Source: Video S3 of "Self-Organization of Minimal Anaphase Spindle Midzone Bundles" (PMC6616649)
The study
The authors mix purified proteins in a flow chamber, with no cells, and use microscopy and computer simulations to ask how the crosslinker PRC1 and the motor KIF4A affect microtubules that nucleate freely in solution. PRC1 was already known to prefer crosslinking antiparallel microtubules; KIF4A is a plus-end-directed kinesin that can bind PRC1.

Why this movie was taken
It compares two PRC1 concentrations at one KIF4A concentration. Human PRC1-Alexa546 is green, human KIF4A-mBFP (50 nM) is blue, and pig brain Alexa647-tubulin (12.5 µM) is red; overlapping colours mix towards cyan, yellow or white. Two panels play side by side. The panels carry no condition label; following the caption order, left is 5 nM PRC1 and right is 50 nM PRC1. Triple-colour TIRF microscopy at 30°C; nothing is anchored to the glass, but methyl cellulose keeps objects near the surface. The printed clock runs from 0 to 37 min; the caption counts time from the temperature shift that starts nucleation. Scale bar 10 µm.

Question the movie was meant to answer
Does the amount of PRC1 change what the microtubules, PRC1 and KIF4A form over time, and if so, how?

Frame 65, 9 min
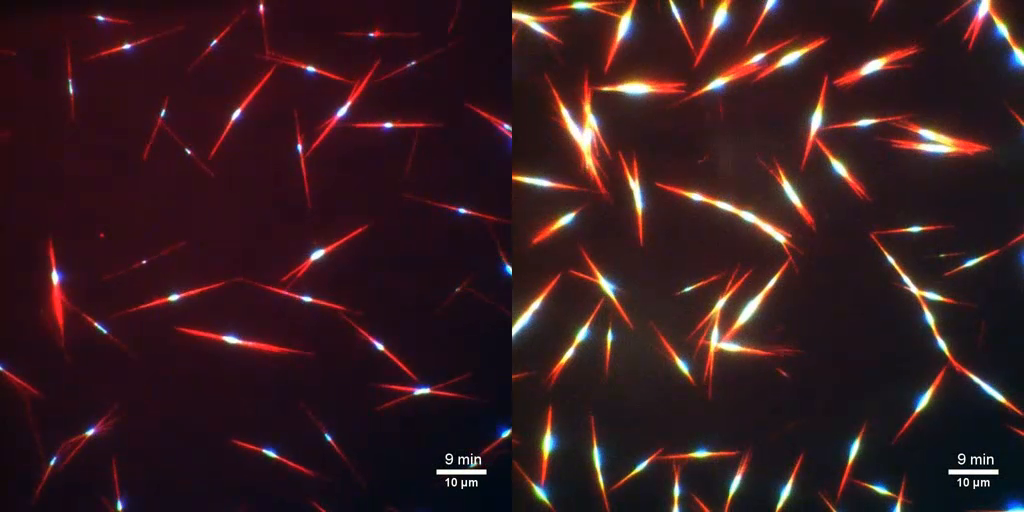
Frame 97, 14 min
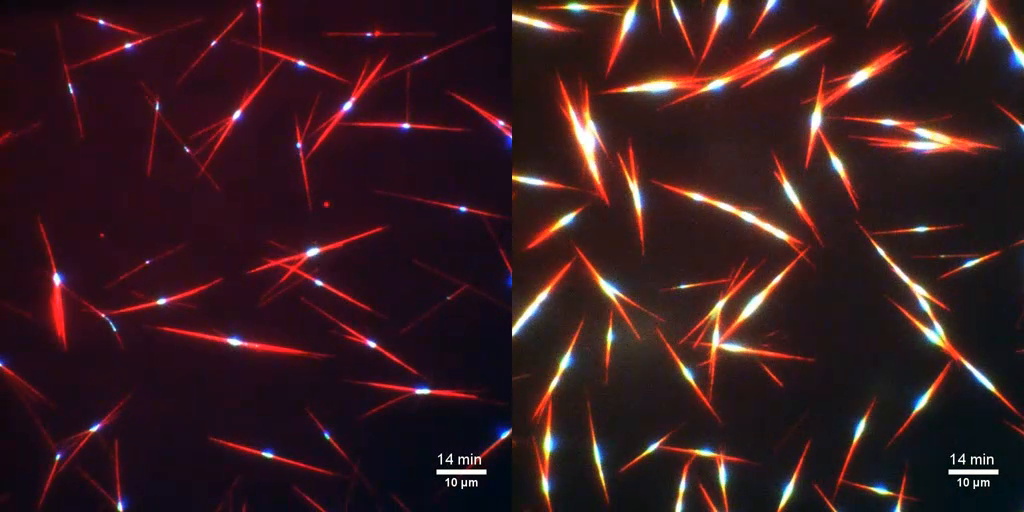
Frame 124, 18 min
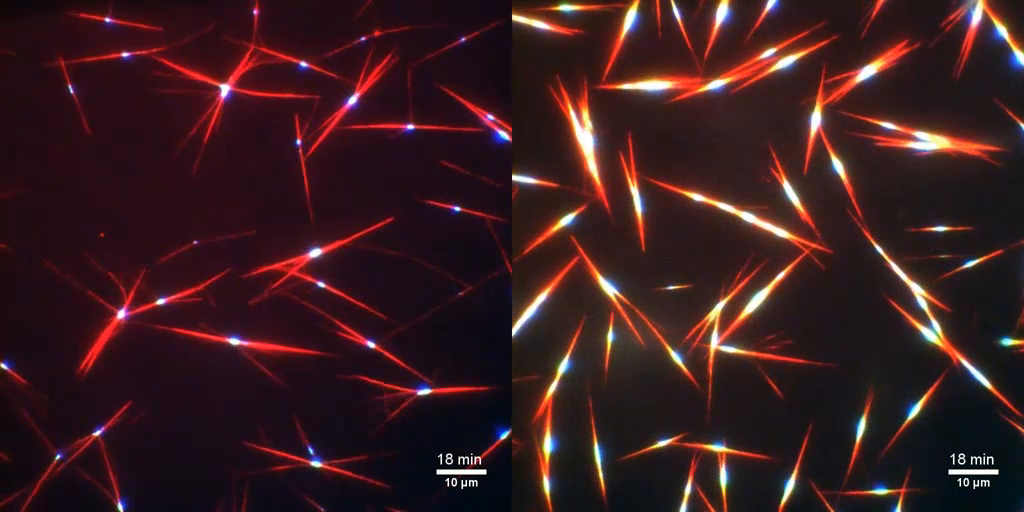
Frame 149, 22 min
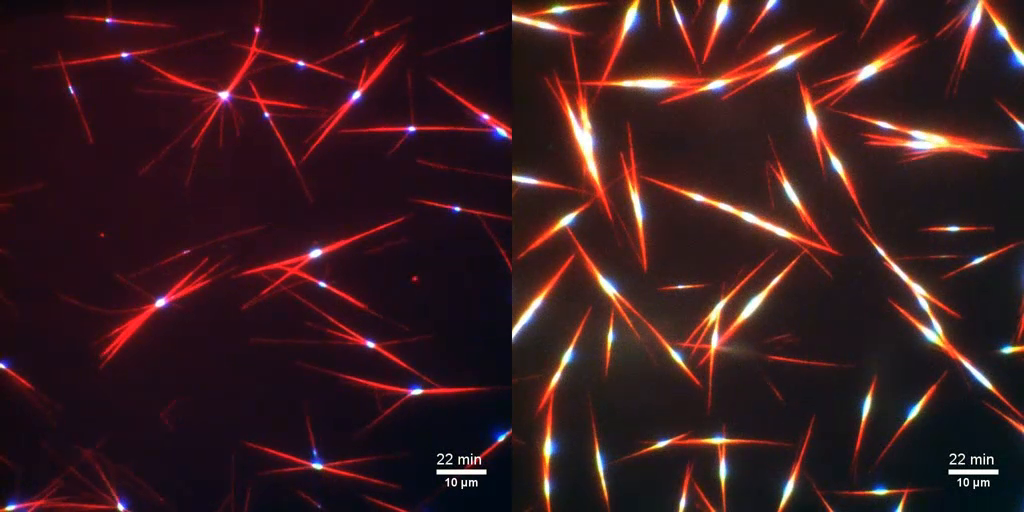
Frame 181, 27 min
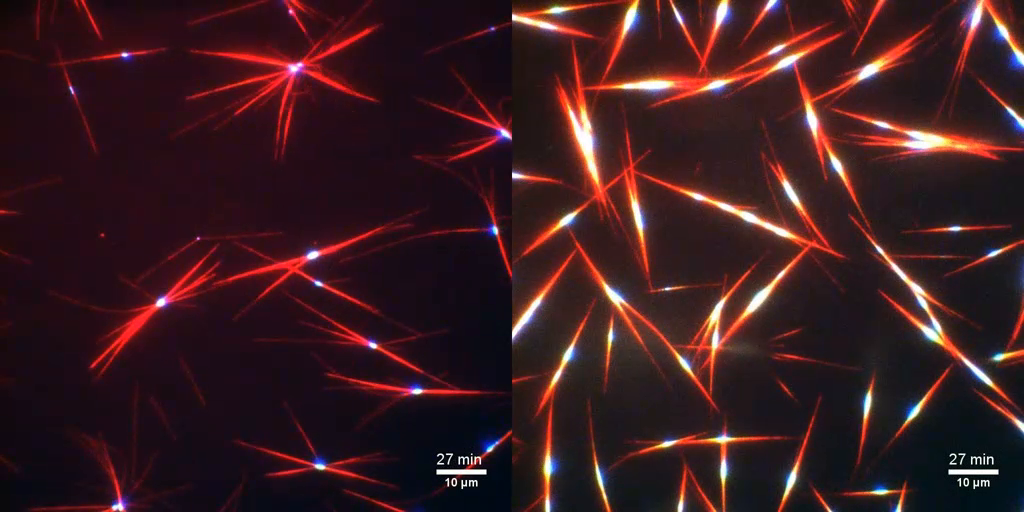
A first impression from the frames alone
Low PRC1 with KIF4A builds aster-like stars by merging whole bipolar bundles into one PRC1/KIF4A focus. Seen: separate bundles touch by their arms, their overlaps converge and one compact focus with many radiating arms remains. At least three neighbouring overlaps join the top star around 24-26 min. Established: KIF4A walks to plus ends, binds PRC1, and the pair slides antiparallel microtubules. Inference: an antiparallel crosslinker plus a plus-end motor also clusters plus ends between bundles, giving asters, a state normally associated with end-clustering motors. The star would be a later state reached through bundles, not an alternative to them.

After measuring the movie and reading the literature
Touching microtubule bundles merge; one lasting star
With little PRC1 and plenty of the motor KIF4A, microtubule bundles that touch draw their centres together; one of the two pile-ups followed became a star with about eight arms that lasted to the end of the movie, and the other straightened back into a two-ended bundle.

The movie cannot test cause: there is no motor-dead control, no polarity mark in the focus and one field per concentration. What follows separates what is seen from what is inferred.

Seen: in the 5 nM PRC1 panel, bipolar bundles that touch pull their bright centres together. Of five approaches followed, three were tracked to zero, one to 5.3 um, and one is by eye. Two top foci sit about 10 um apart for ten frames, then meet within seven, about 160 nm/s. Around 24-26 min three more centres run into the same place. The resulting star has about eight arms and lasts to the end, some 11 minutes. The left cluster differs: its foci merge at about 90 nm/s, it looks star-like for a few minutes, then its arms swing into two opposed fans, axial order 0.35 rising to about 0.62. So one of two structures stayed a star, and a star is not the general later state.

Polarity: two arms could be read, growing outward at 9.8 and 7.2 nm/s. The paper's minus ends grow at about 8-11 nm/s and plus ends at about 31. This supports plus ends inside, on two arms, and does not exclude mixed polarity in the focus.

Motor dependence: both touching pairs measured in the PRC1-only movie stay apart. At 20 nM PRC1 with KIF4A one pair closes from 14.2 to 4.3 um before the movie ends. Approach is therefore not special to 5 nM. In S4 one adjoining pair stays unmerged despite 50 nM KIF4A, so contact is not always enough.

Against a single focus that holds everything: visible PRC1 falls by 38-63% in all three fusion regions, while one unmerged bundle loses about 8%, and the right focus fades before arrival. A rise out of the TIRF layer is likely, but untested. Two of the five approaches were also creeping closer before their fast phase.

The source paper already reports the central event: bundles that contact fuse and align, driven by KIF4A, and not without it. Fig 2B shows it and Fig 2A includes an unremarked star-like cross; Fig 4A shows only bipolar bundles. Not stated in the parts I read is that fusion of many bundles can stay splayed. Plus-end asters from a plus-end motor plus passive crosslinker were simulated with other proteins, and KIF11 alone makes them experimentally. This is one modest variant of a known behaviour.

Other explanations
1. Chance collision in methyl cellulose or depletion bundling. For: crowding agent present, bundles float. Against: foci close over about 10-19 um after flat periods; 2 of 2 PRC1-only touching pairs do not. Likelihood 0.08.
2. Flow or stage drift. Against: panel shift about zero at tested frames. Likelihood 0.02.
3. Bundles overlaid at different heights. For: right focus fades before contact; label falls 38-63%. Against: arms then share one centre for about 11 min. Likelihood 0.1 for the star as a whole, about 0.3 for the right bundle alone.
4. A PRC1 condensate as sticky hub. For: PRC1/MAP65 condensates that form asters are reported (abstract only). Against: bundles form first; no such hub in the PRC1-only movie. Likelihood 0.04.
5. Low PRC1 specifically required for stars. For: at a fixed green threshold foci fall from 38 to 15 at 5 nM and stay at 50-48 at 50 nM; with a more sensitive detector the change is only 66 to 52 against 70 to 79. Against: one field each, bleaching, loss from the TIRF field, different crowding and arm length, and approach also seen at 20 nM. Cannot tell.

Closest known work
Nearest: PMC6616649 (source, opened): same fusion, motor need and inferred polarity. What is left as new is one star that does not align for about 11 min.
PMC9388136 (Henkin 2022, passages opened): simulated plus-end asters from plus-end motor KIF11 plus a passive double-tail crosslinker. Same principle; other proteins, simulation only.
PMC6198040 (Roostalu 2018, passages opened): KIF11 alone makes plus-end-in asters at low tubulin and high motor. Same polar state; the motor crosslinks by itself.
PMC6200392 (Wijeratne 2018, passages opened): PRC1-Kif4A end-tags align plus ends of several antiparallel microtubules. Same proteins; immobilised microtubules, arrays and not stars.
PMC12516129 (2025, passages opened): plus-end-in asters in Xenopus extract whose centres merge; require MKLP2; PRC1/Kif4A suggested only.
PMC10367440 (abstract only): MAP65/PRC1 condensates forming asters.
PMC5996955 (Nguyen 2018, Prc1E/Kif4A in egg asters): could not be opened, so overlap with it is unchecked.

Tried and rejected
Foci counted at a fixed green threshold as a fusion rate: confounded by bleaching and field loss, and much weaker with a sensitive detector. Arm counts as a star detector across movies: reads up to 7 at one focus in the 50 nM panel and up to 7 in S2, where bundles merely cross, so only the tracked star is used. First right-focus track failed from frame 167; redone from hand seeds. Small-focus track failed at frame 166. Arm-growth traces that hit the 30.6 um limit discarded. Label sums cannot separate shedding of protein from a rise in height or display clipping.

